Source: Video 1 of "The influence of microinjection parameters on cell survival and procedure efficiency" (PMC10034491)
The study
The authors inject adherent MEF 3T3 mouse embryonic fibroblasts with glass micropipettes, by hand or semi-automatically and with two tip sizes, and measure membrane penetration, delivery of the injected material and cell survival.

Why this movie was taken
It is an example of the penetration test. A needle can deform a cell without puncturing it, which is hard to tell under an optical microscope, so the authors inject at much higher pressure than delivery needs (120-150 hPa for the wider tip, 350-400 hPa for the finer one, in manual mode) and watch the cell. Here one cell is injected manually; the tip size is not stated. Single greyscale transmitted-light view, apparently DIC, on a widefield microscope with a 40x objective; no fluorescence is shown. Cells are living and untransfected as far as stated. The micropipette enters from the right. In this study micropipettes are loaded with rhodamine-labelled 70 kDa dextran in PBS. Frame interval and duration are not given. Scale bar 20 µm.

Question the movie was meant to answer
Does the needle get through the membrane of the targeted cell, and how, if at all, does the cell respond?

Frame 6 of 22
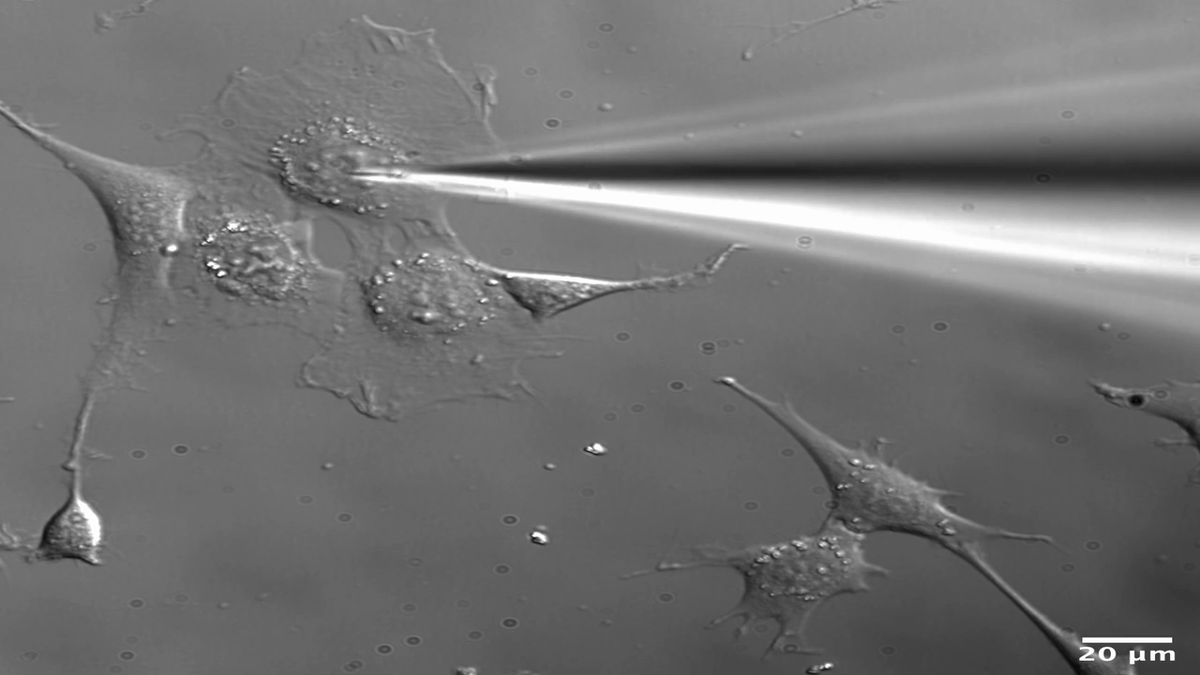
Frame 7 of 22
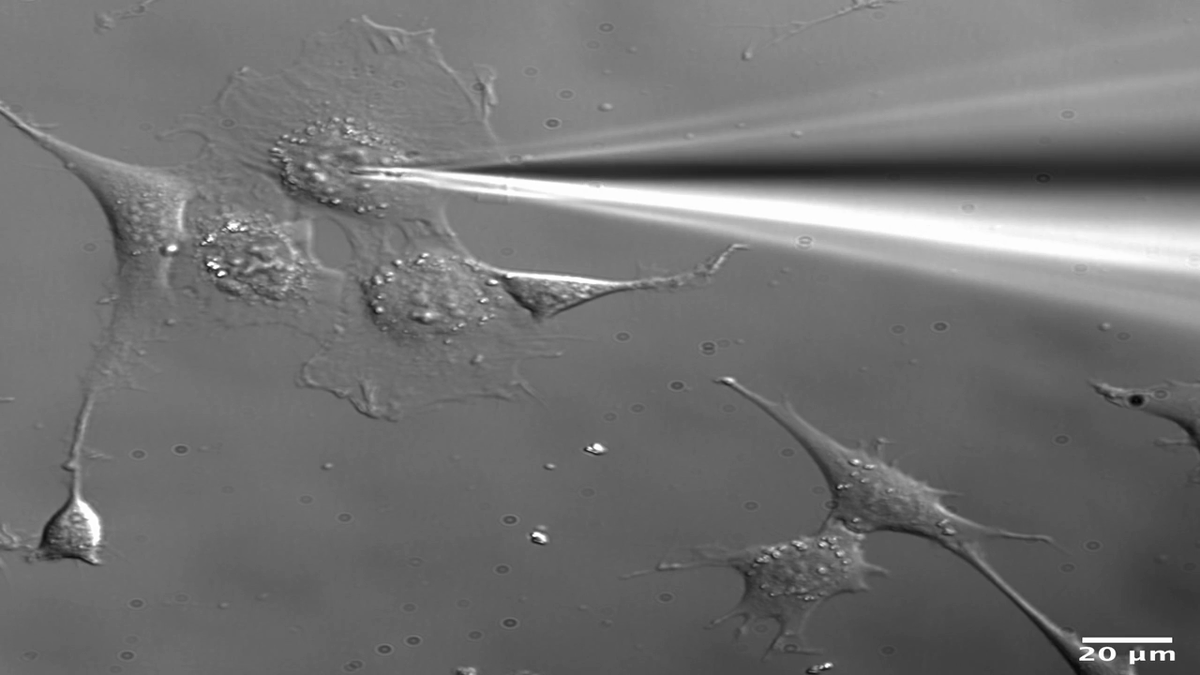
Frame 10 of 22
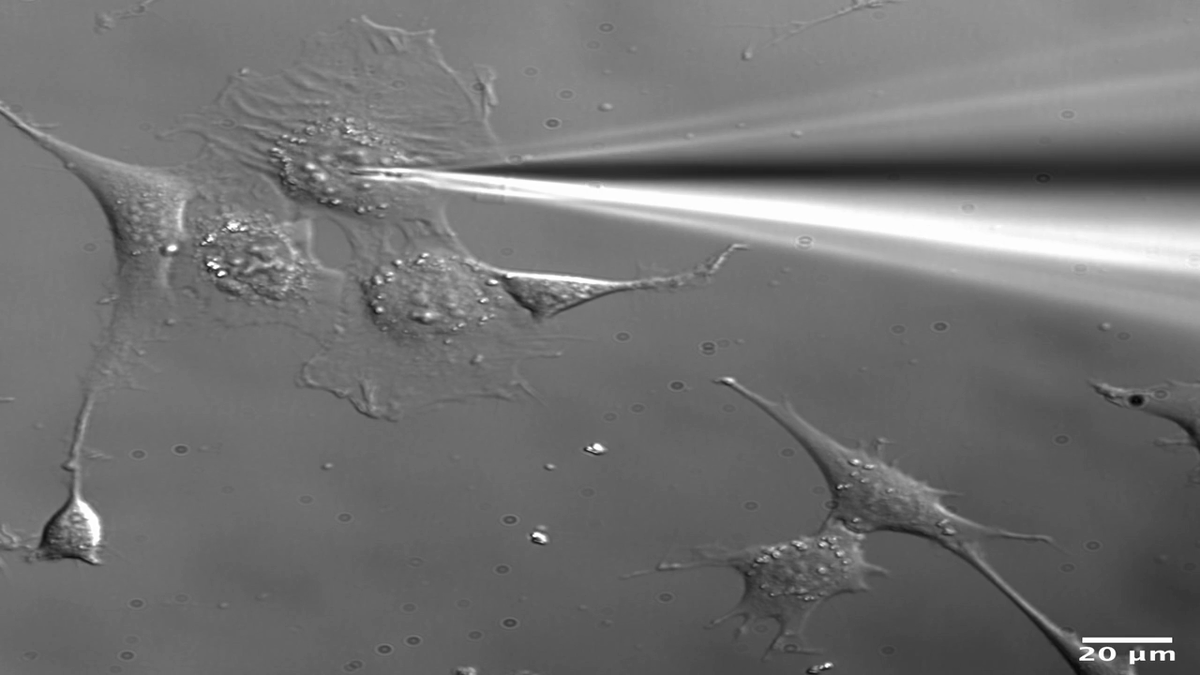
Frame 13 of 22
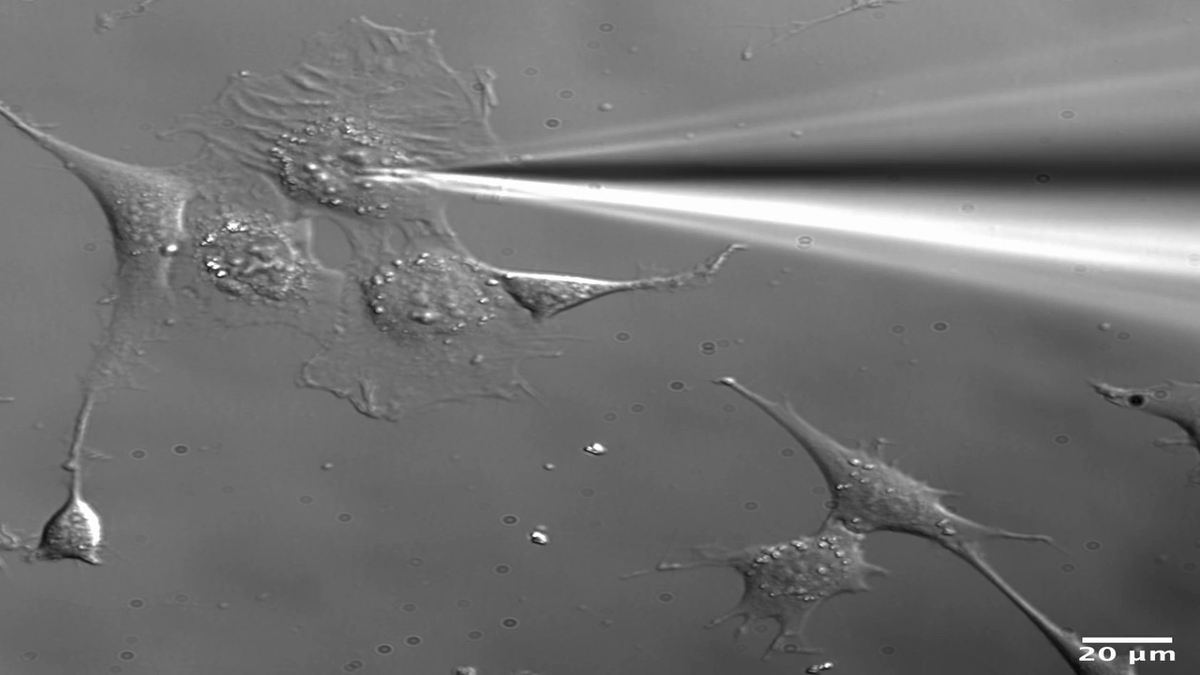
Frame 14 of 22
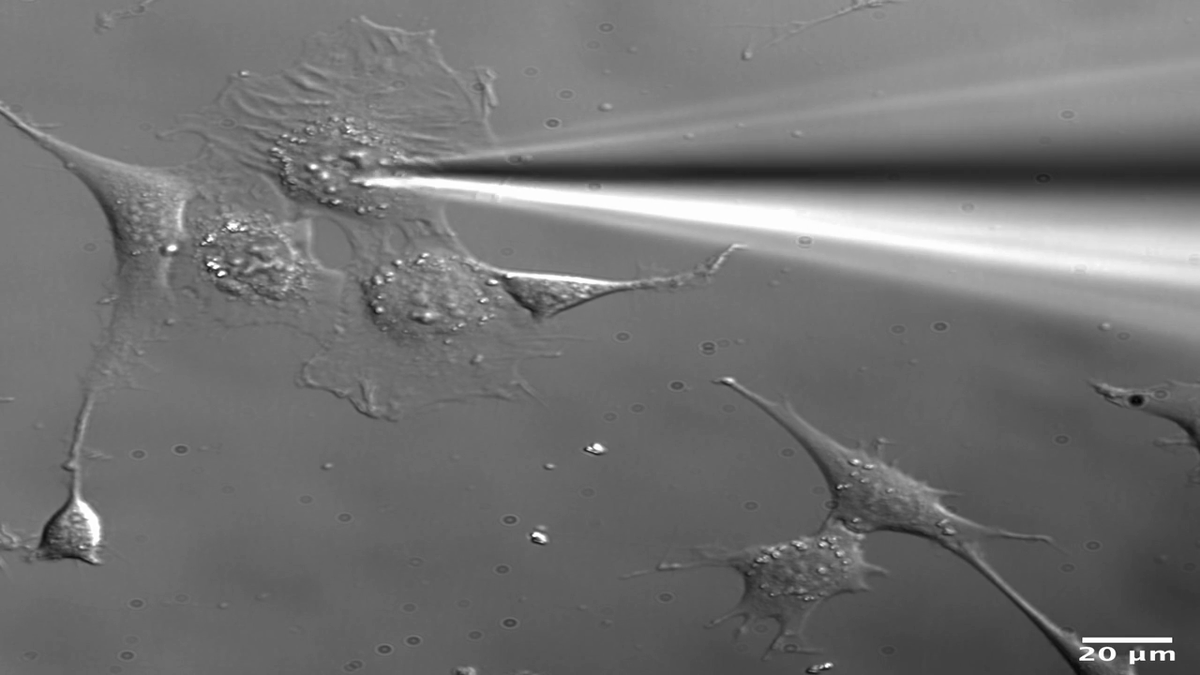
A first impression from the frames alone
Ridges spread outward across the lamella while the needle is at rest. Ridges and furrows appear beside the granule ring and then extend and deepen toward the margin, with the pipette essentially still from frame 8 to about frame 12. The inner relief saturates while the outer relief keeps growing, so the cell is transmitting something outward over several frames. A poroelastic front of injected fluid lifting a tethered membrane is the leading inference. A spreading cortical contraction, for example calcium-triggered, would also wrinkle a lamella and is not excluded. The background asks for a yes/no penetration readout and does not describe a travelling pattern of this kind.

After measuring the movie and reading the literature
Injected fluid probably raises ridges across one fibroblast
In the one cell filmed, high-pressure injection is followed by fixed ridges appearing first near the needle and then farther out across the cell's thin skirt while the needle is still, an event the authors already report as the "propagation wave" that shows the needle got in.

No test of cause was possible here: the movie has no dye, height or calcium signal, no time base and no contact-only control, and it shows one injection of one cell.

What is seen is real. The needle descends in frames 5-7 and then holds still to within 0.15 pixel per step through frame 12. Ridges come up near the nucleus first and later farther out. In the northwest skirt, relief 14-17 µm from the tip reaches four-fifths of its frame-12 value by frame 8, while relief 25-28 µm away rises about ninefold between frames 8 and 12. Onset rises with distance in four of four measurable sectors at three thresholds; 49 of 94 blocks reach half height only after frame 8. Empty background stays flat. Neighbouring cells change, but slowly and without the abrupt rise.

The first report needs three changes. The response starts during descent, at frames 6-7. No ridge travels; each grows in place, and what spreads is the time of appearance. And the order is not established everywhere: beyond 25 µm in the northwest it vanishes at the lowest threshold, and the west-northwest side responds mostly before frame 8.

Injected fluid lifting the surface is the best account, at about 75%. West-northwest relief falls by 8-11% per frame as the needle leaves, and central granules are not dragged inward. Several measurements go against it, or require something more. Relief in the far northwest keeps rising after withdrawal, much of the north barely changes, and over half of the relief remains at frame 20 in every region measured. One stretch of margin moved inward by 0.41 µm. Contraction, alone or added later, therefore remains possible. Old folds predict the new ridges in only two of four regions, so tethering is a guess.

The proposed square-root-versus-linear test would not decide the matter: pressure injection into adherent cells gives a lag linear in distance, interpreted as fluid flow through porous cytoplasm (PMC13008352).

The source paper already reports this event as a "propagation wave" of injected material reaching the lamellipodia, and uses it as proof of puncture. All its figures were opened. Figure 4 shows this cell later without a prominent ridge array; Figure 5, at lower pressure, has no before image and cannot serve as a control. The second movie starts too late.

What is left is a description of uneven, stationary ridges in one cell: a modest addition to a reported and physically understood event.

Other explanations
1. Calcium-triggered contraction or tension, about 17% as the main cause and plausible as a later addition. FOR: puncture admits calcium (established); margin inward 0.41 µm; far ridges grow after withdrawal; relief persists. AGAINST: no general inward drag, and the sharp WNW fall on withdrawal. A tension wave need not drag granules. Untested: calcium, inhibitors. A travelling ruffle is disfavoured because the crests are stationary.
2. Direct push by the needle, about 6%. FOR: earliest change coincides with descent; most WNW blocks pass half before frame 8. AGAINST: 49 of 94 blocks reach half-maximum after frame 8 with the shaft still; indentation gave a first phase without distance lag in PMC13008352. Untested: contact without puncture.
3. Imaging artefact, about 2%. FOR: slow change in neighbours; DIC direction and shaft shadow affect visibility. AGAINST: no abrupt change there, background flat, drift small.

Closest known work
PMC10034491 (source, opened): the same event, reported as a propagation wave of injected material; not quantified.
PMC13008352 (opened, passages): beads on adherent cells rise after pressure injection with lag linear in distance, approximately constant front speed, Darcy flow; prolonged injection gives blebs. Same: outward-delayed surface response to injection. Differs: patch-type fluid link, measured height, no ridge pattern in the passages read. Left as new: only the stationary ridges and uneven spread in one lamella.
PMC8649806 and PMC5481797 (search abstracts only, not opened): poroelastic volume change after osmotic shock; travelling actin fronts in dorsal ruffles. Leads, not tests.

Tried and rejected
Outermost-threshold front tracker: jumped to 38 µm in N at frame 7; dropped.
Distance-time law: linear beats square-root in 4 of 4 sectors by little (residual 0.08-0.41 against 0.13-0.54 frame); one-frame sampling, and published fluid injection also gives a linear lag, so it does not separate fluid from an active wave.
"Neighbours unchanged" (my first draft): wrong, they change slowly.
"Ridges fade as the needle lifts" as a whole-cell statement: narrowed to WNW and inner bins.
Pre-existing folds everywhere: 2 of 4 regions only.
Six literature searches gave nothing nearer than PMC13008352.

